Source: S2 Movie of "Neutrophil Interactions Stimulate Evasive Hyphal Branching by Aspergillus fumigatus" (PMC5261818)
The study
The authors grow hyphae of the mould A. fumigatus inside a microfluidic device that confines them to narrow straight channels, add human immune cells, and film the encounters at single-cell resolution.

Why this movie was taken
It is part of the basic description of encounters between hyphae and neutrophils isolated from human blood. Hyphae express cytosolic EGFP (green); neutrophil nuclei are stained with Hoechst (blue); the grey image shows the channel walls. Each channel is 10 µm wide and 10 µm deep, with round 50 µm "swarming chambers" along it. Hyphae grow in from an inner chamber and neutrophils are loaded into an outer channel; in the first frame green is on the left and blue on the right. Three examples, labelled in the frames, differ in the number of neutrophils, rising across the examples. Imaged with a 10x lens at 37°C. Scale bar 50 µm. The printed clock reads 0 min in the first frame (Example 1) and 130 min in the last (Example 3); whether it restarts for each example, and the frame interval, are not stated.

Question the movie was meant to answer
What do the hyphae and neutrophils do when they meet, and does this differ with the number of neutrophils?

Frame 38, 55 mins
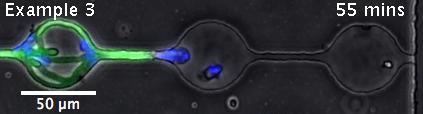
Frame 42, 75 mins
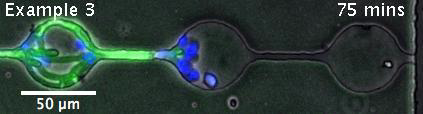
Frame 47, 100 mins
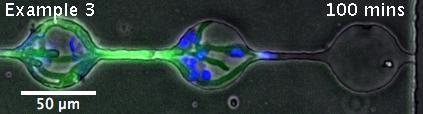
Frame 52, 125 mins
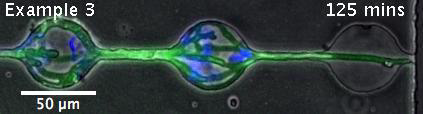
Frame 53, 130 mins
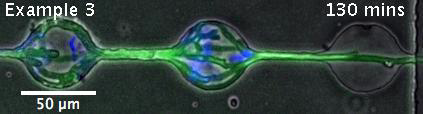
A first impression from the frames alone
Hypha-shaped structures carry the Hoechst signal as neighbouring neutrophil nuclei disperse. Seen: the short forked outgrowth that appears by 120 min has the outline of a hypha, but its signal is mostly Hoechst with little EGFP. Stretches of the central and lower hyphae inside the cluster also take on Hoechst by 125-130 min, whereas hyphae outside the cluster stay EGFP-dominated. Known: Hoechst was used to stain neutrophil nuclei, and extracellular traps can coat hyphae in other work. Inference: the hyphae may be coated with released neutrophil DNA, or dye freed from dying neutrophils may enter the fungus and stain its nuclei. The outgrowth might instead be neutrophil material that only looks like a hypha. My notes called it an EGFP outgrowth and did not consider this. Simple overlap with out-of-focus haze is the main dull explanation.

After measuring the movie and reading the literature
Blue fungal branch is mostly overlapping neutrophil DNA haze
In one film, a blue-looking fungal branch proves to be a green branch lying in a blurred cloud of nuclear stain from neutrophils losing their compact nuclei; whether a little of that stain also sticks to the fungus cannot be told.

The tests that would settle this (raw channels, optical sections, an impermeant DNA dye) cannot be run on a published overlay. The claim rests on one fork in one chamber, over three frames.

In the most crowded example, a fungal hypha branches among neutrophils. Late in the film a short forked outgrowth appears and looks blue rather than green. The first reader asked whether the fungus was coated or stained with neutrophil DNA.

The outgrowth is real, and it lengthens. The change in the neutrophils is also real: compact nuclei become a broad haze while the cluster's total blue changes little. Nuclei at the outer mouth stay compact, so focus drift does not explain it. An earlier dispersal happens in the inner chamber.

The statement that the outgrowth has mostly Hoechst and little EGFP is not supported. Colour is stored at half the resolution of the grey image, so the crisp outline is from the grey picture. After a smooth haze is removed, green picks out the fork's position in nearly every fit (best or next best in 11 of 12), blue in 1 of 12. Blue forks added in software are recovered almost exactly, so the test could have seen one. Only about 5-22 of a blue level of 72-75 can follow the fork. Along the lower hyphae, green follows the hyphae and blue does not. A hypha leaving the cloud stays nearly free of blue, which argues against dye spreading through the fungus.

Some measurements go the other way. The fork's blue step, though small, is positive in all 12 fits. Blue peaks at the fork's tip, and newly occupied pixels gain more blue than their surroundings. In 2 of 4 haze regions blue follows dark structures, although both contain a dark, still-blue neutrophil body. A thin DNA coat, a cloud centred there, colour blur or the merging method could each give this. I therefore call coating undecided but unlikely.

S1 contains the same channel and is not an independent repeat; no independent repeat was found.

The paper already reports NETosis in this device, pictures a blue NET along a hypha and counts NETs. Its Fig 2E shows this fork without comment. NETs against A. fumigatus, and NETs on the surface of A. nidulans hyphae, were published earlier. That the haze here is NET DNA is inferred.

The best reading, at about 80%, is an ordinary branch seen through dispersed nuclear stain: mainly an overlay and projection artefact on known biology.

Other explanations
1. Neutrophil DNA sticking to the fork. For: positive step of 5-22 in 12 of 12 fits, tip peak; NETs bind Aspergillus hyphae elsewhere, and Fig 3Cii shows blue NET signal along a hypha. Against: best mask position in only 1 of 12 fits; lower hyphae show none. About 14% as the main cause; a thin coat in addition to haze is not excluded.
2. Dye enters the fungus and stains its nuclei. Against: no puncta seen; the horizontal hypha leaving the cloud stays at blue 1-11 in frames 47-53. 10x could hide small nuclei. About 3%.
3. The outgrowth is neutrophil material. Against: smooth forked shape, steady extension, own EGFP. About 3%.
4. Non-additive merging giving more blue over dark objects. Fits the upper region (slope -0.16 to -0.25, predicted -0.17 to -0.23) but not the lower cluster (about 0, predicted -0.3). At most a contributor to the small step.
5. Focus drift. Against: outer-mouth nuclei stay compact in the same frames.

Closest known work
Nearest: PMC5261818 (opened), the source: NETosis and hyphal exposure to NETs in this device, same cells and dye; Fig 3Cii shows blue NET along a hypha. Left as new: only the unproven possibility of a coat on a freshly grown branch.
PMC4619649 (opened): propidium-iodide-stained NETs on the surface of A. nidulans hyphae. Closest to DNA-coated hyphae; confocal stills, not a growing branch.
PMC2861696 (opened): human neutrophils release NETs against A. fumigatus, time-lapse with propidium iodide; cells enlarge then burst. Different dye, no channels.
PMC7184738 (opened): loss of visible condensed nuclei mirrors NET release (Sytox) in swarms on Candida. Different fungus.
PMC7157820 (opened): neutrophil vesicles enter A. fumigatus hyphae; hypha-associated DNA staining marks damage. Bears on dye entry; no Hoechst transfer in the passages read.
One search for Hoechst moving from neutrophils into fungi found nothing relevant.

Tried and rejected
A plain dark-versus-bright comparison (fork 72-75, bright ring 41-45) first suggested a blue hypha, but the ring lies farther from the haze centre. Removing a haze cut the step to 5-22 depending on the model; my first figure of 5-15 used one model only. Screen-type merging failed as a full explanation in the lower cluster. S1 gave no later frames. The rise of blue in the box round the fork cannot be read as uptake because neighbouring nuclei spread into it.

